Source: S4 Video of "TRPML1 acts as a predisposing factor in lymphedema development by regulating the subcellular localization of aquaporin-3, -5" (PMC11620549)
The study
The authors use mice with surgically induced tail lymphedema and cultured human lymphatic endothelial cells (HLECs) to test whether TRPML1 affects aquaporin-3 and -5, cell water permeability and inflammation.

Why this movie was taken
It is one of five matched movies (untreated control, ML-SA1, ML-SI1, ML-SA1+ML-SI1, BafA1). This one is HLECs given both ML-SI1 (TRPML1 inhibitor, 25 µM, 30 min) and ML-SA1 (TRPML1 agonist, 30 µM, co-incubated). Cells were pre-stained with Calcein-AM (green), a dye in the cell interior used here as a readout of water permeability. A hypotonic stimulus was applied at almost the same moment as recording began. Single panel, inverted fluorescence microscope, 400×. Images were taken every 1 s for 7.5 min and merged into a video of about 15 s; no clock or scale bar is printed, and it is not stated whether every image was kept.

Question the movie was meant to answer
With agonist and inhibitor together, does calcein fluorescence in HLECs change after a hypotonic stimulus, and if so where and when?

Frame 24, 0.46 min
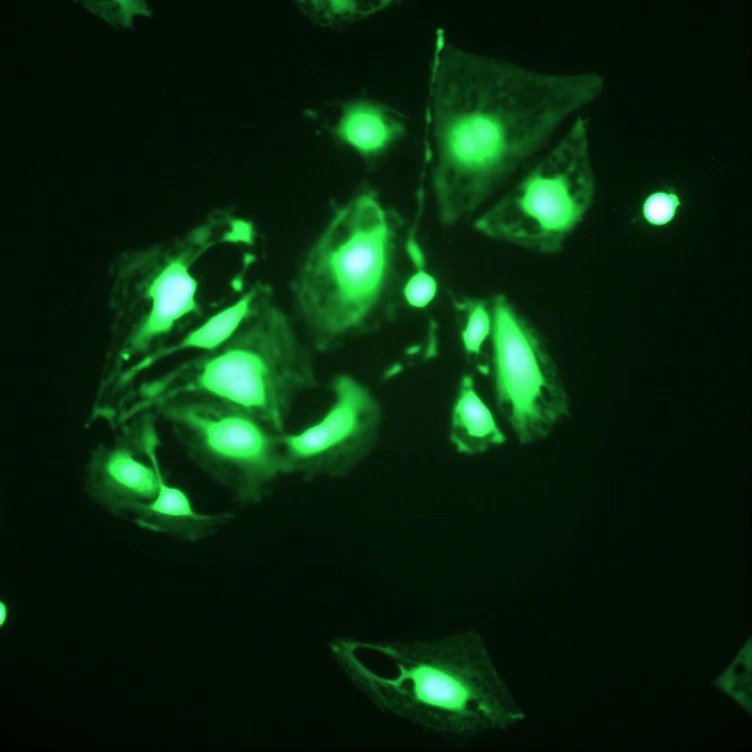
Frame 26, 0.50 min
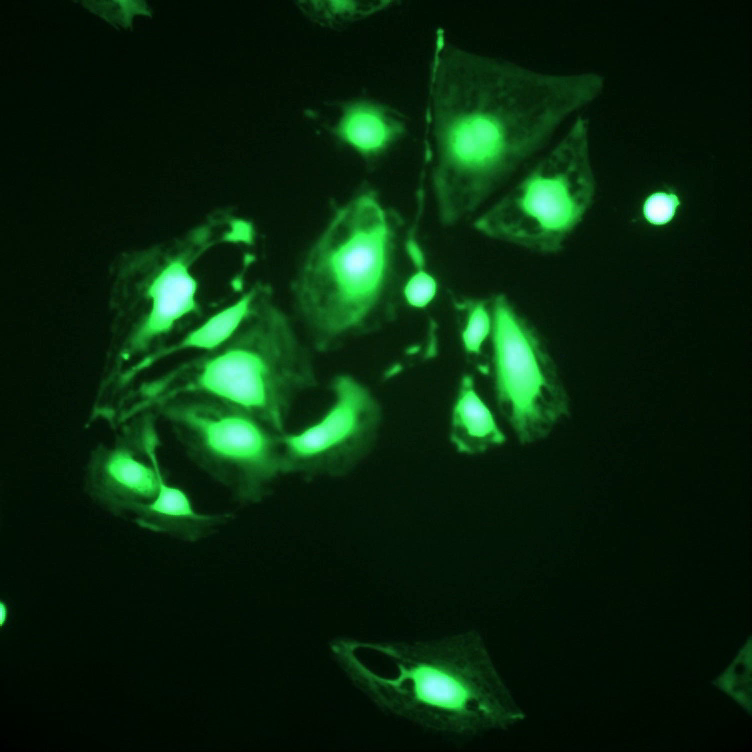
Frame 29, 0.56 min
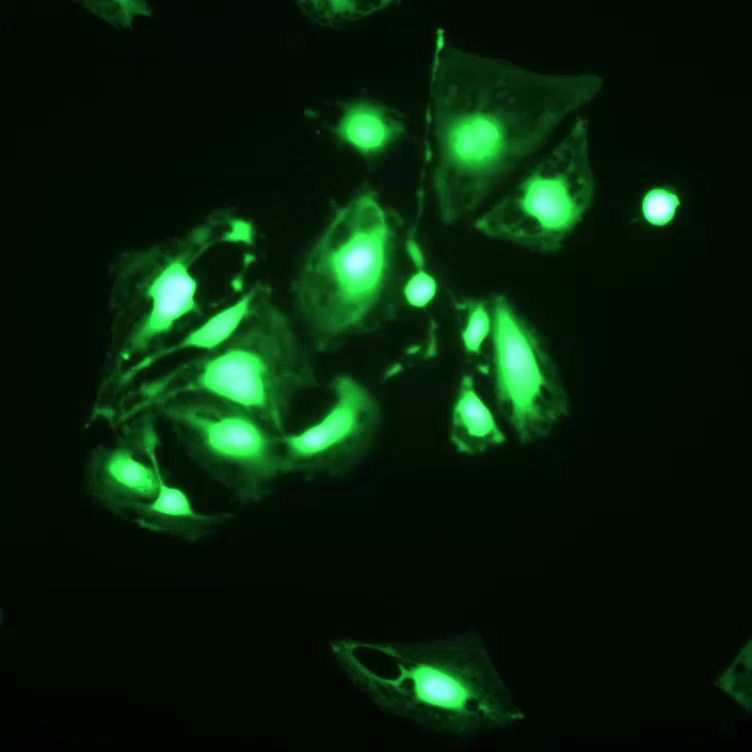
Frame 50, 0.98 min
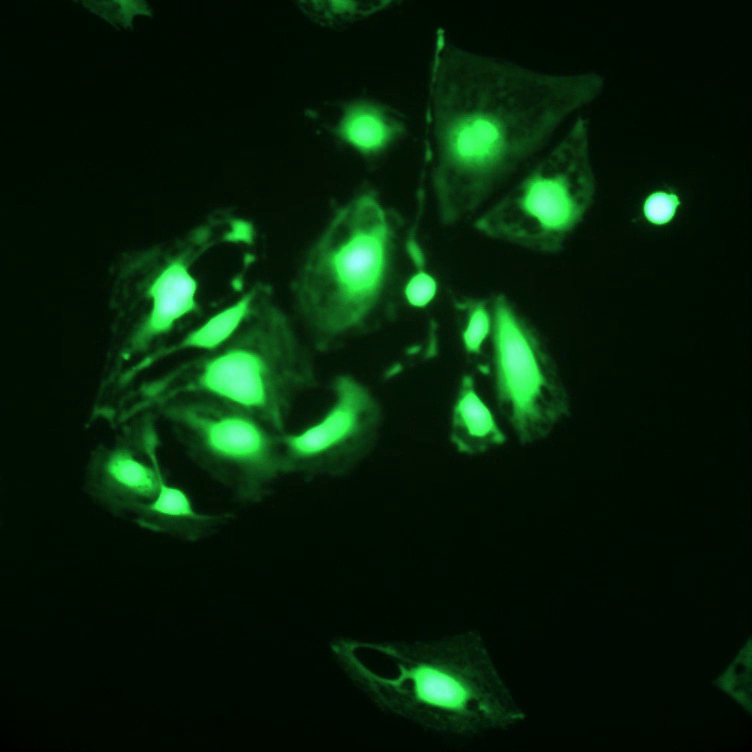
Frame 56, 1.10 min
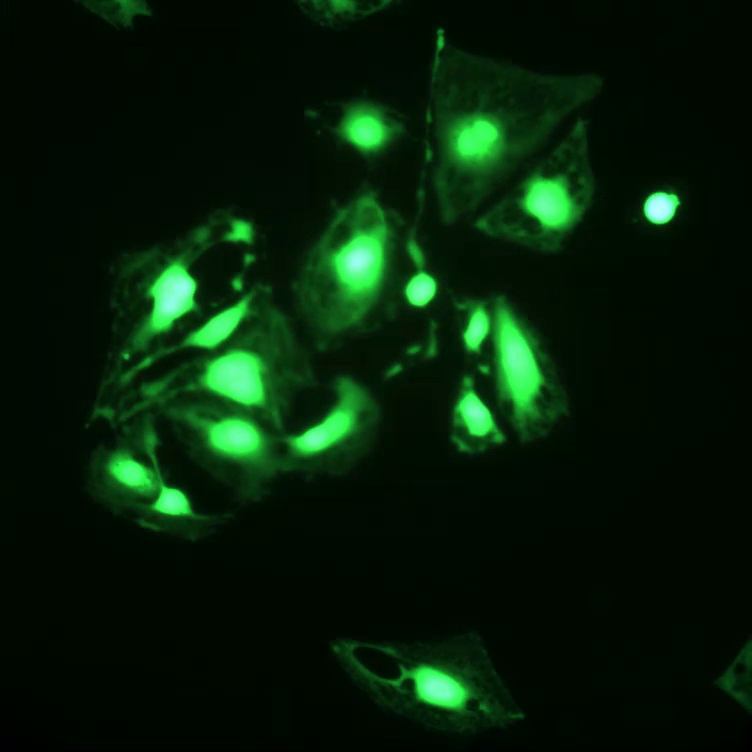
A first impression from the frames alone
No early outbreak of calcein-bright margin spots when ML-SI1 accompanies ML-SA1. Seen: between about 0.5 and 1.1 min the spread cells keep smooth, steadily fading margins. According to the earlier notes, the agonist-only movie shows many bright spots breaking out along margins and lamellae between about 0.5 and 0.9 min. Inference: the visible drug-sensitive response may be a local membrane or cytosol rearrangement, such as blebs or retraction tips, rather than a change in whole-cell brightness. TRPML1 calcium release could drive it through contractility or lysosome fusion at the plasma membrane. If so, spot counts would separate the conditions better than mean calcein, whose fall is similar in untreated cells.

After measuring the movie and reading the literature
Early bright spots absent when blocker is added
In single filmed fields put in dilute fluid, cells given a lysosome-channel activator sprout over 150 bright beads at their edges within about a minute while cells also given the blocker do not, as the source paper already shows, although a few beads appear later in the two movies with the blocker.

Replicates, a membrane marker, TRPML1 knockdown and isotonic agonist are all missing, so what follows describes one field per condition, and cause is untested.

Endothelial cells given the TRPML1 agonist ML-SA1 and then hypotonic medium break out in calcein-bright beads. With the inhibitor ML-SI1 also present they do not, in the early window. At the six frames sampled from 26 to 56 the two-drug movie has at most 4 new spots in its thin areas and 0 of 5 large objects (merged clusters, not single cells) has three or more; the agonist movie goes from 0 at frame 30 to 161 at frame 50, in 9 of 11 objects; the other three movies have none. Asking for absolute brightening gives 0 against 173 at frame 57. Injected spots are recovered in the two-drug movie as in the others. A looser threshold does find 24 to 47 weak peaks there, against 18 to 220 with agonist alone, and there is a global brightness step at frame 29, so 'steadily fading' is wrong.

What are the beads? Of 144 followed, 29 pass through a ring stage; the typical bead gains signal while the nearby lamella dims, then shrinks and fades. I favour blebs lifted off a weakened cortex (about 55%), because the paper's phalloidin panel shows actin loss with ML-SA1 but not with both drugs and hypo-osmotic blebbing governed by membrane-cortex adhesion is known (PMC4255193). Against this, 115 of 144 show no ring, 69 of 144 become dots at just frames 39 and 41, and that movie starts softest of the five, sharpens at that moment and begins to drift. Focus may shape what is seen. Contractility and lysosome fusion are untested.

The finding is not new. The paper states the spots were 'not observed in the other treatment groups' and shows it in Fig 5A and the S2 caption. The same agonist-inhibitor logic was published for aquaporin-2, actin and calcein swelling in kidney cells (PMC9861594).

Small remainders: early spot counts separate these five fields more sharply than calcein decay; the '26th second' label of Fig 5A does not fit the movie, where spots appear at frames 31-41; and the inhibitor movies later gain spots, 20 with ML-SI1 alone and about three on a cell with both drugs, while control and BafA1 gain none. More spots with inhibitor alone than in untreated cells does not fit a simple TRPML1 dose story.

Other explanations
Likelihoods are judgement and overlap.
1. Field or plating difference in the single two-drug field: ~15%. For: one field each, main is more crowded. Against: all four fields without agonist alone are free of early spots, and spots occur in 9 of 11 S2 objects. Needs replicates; not testable.
2. Focus change exposing existing spots in S2: ~12%. For: S2 is the softest of the five movies at frame 1 (1.53 vs 1.62-1.82) and the only one whose sharpness rises, from frame 39; drift starts about then; 27 spots turn to dots at frame 39 and 42 at 41. Against: the other 75 do not turn at those two frames (17 each at 44 and 46, 14 at 49, 9 at 51); no rings or dots seen at frames 1-26; local calcein excess rises about six-fold. The frame clustering is partly codec updating.
3. Codec or brightness step hiding spots in main: ~3%. Against: injection recovery and fine texture kept at frame 44; encoder loss itself untested.
4. Vacuoles or fused lysosomes filling with calcein: ~12%. For: ring-first in 29 of 144. Against: mostly marginal, brighter than surroundings; no marker, untested.
5. Myosin contractility (first reader): ~10%, overlaps blebs. Fig 4E shows actin loss, not contraction; untested.
6. Authors' local water-flux bursts: can supply pressure, but water entry alone does not concentrate dye in beads; untested.

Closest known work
Nearest: PMC11620549 (source, opened): same movies and same finding; no counts, water-flux reading.
PMC9861594 (opened, passages): mouse collecting-duct cells. ML-SA1 gave AQP2 membrane accumulation, actin depolymerisation and faster hypotonic swelling by calcein plate assay; ML-SI1 prevented the first two and returned swelling to control; ML-SI1 alone and BafA1 left swelling unchanged; BAPTA and cyclosporine A blocked AQP2 and actin effects. Same drug logic; other cells, no spots in passages read.
PMC4255193 (opened, passages): hypo-osmotic challenge blebs 82% of stem cells vs 62% of differentiated cells without a swelling difference, tied to membrane-cortex adhesion. No TRPML1, no calcein.
Abstract only: PMC12152492 (TRPML1 calcium and myosin IIA); PMC13083957, PMC7817837 (calcium in expanding blebs).
Left as new: only the counts and timing, the bleb reading (untested), the figure-label mismatch, and the few late spots in the two ML-SI1 movies.

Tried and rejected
Relative-contrast counts late in the movie: every condition climbs as lamellae fade, so the absolute test was used. Detector failure in main: injection recovered 150/200. Drift as cause in main: too small. Focus change in S2: not excluded for the ring-to-dot look. A check failed on a missing module and was rerun as a check.
First reader's 'mean calcein fall is similar': lamella end/start 0.14 NC, 0.21 ML-SA1, 0.25 ML-SI1, 0.20 both, 0.17 BafA1; soma at frame 56 is 0.88-0.91 in all. Broadly right, but bleaching and display saturation are uncorrected and early lamella loss is greatest in main.
Correction to my first draft: S2 is the softest movie of all five, and main and S2 drift are now given separately.

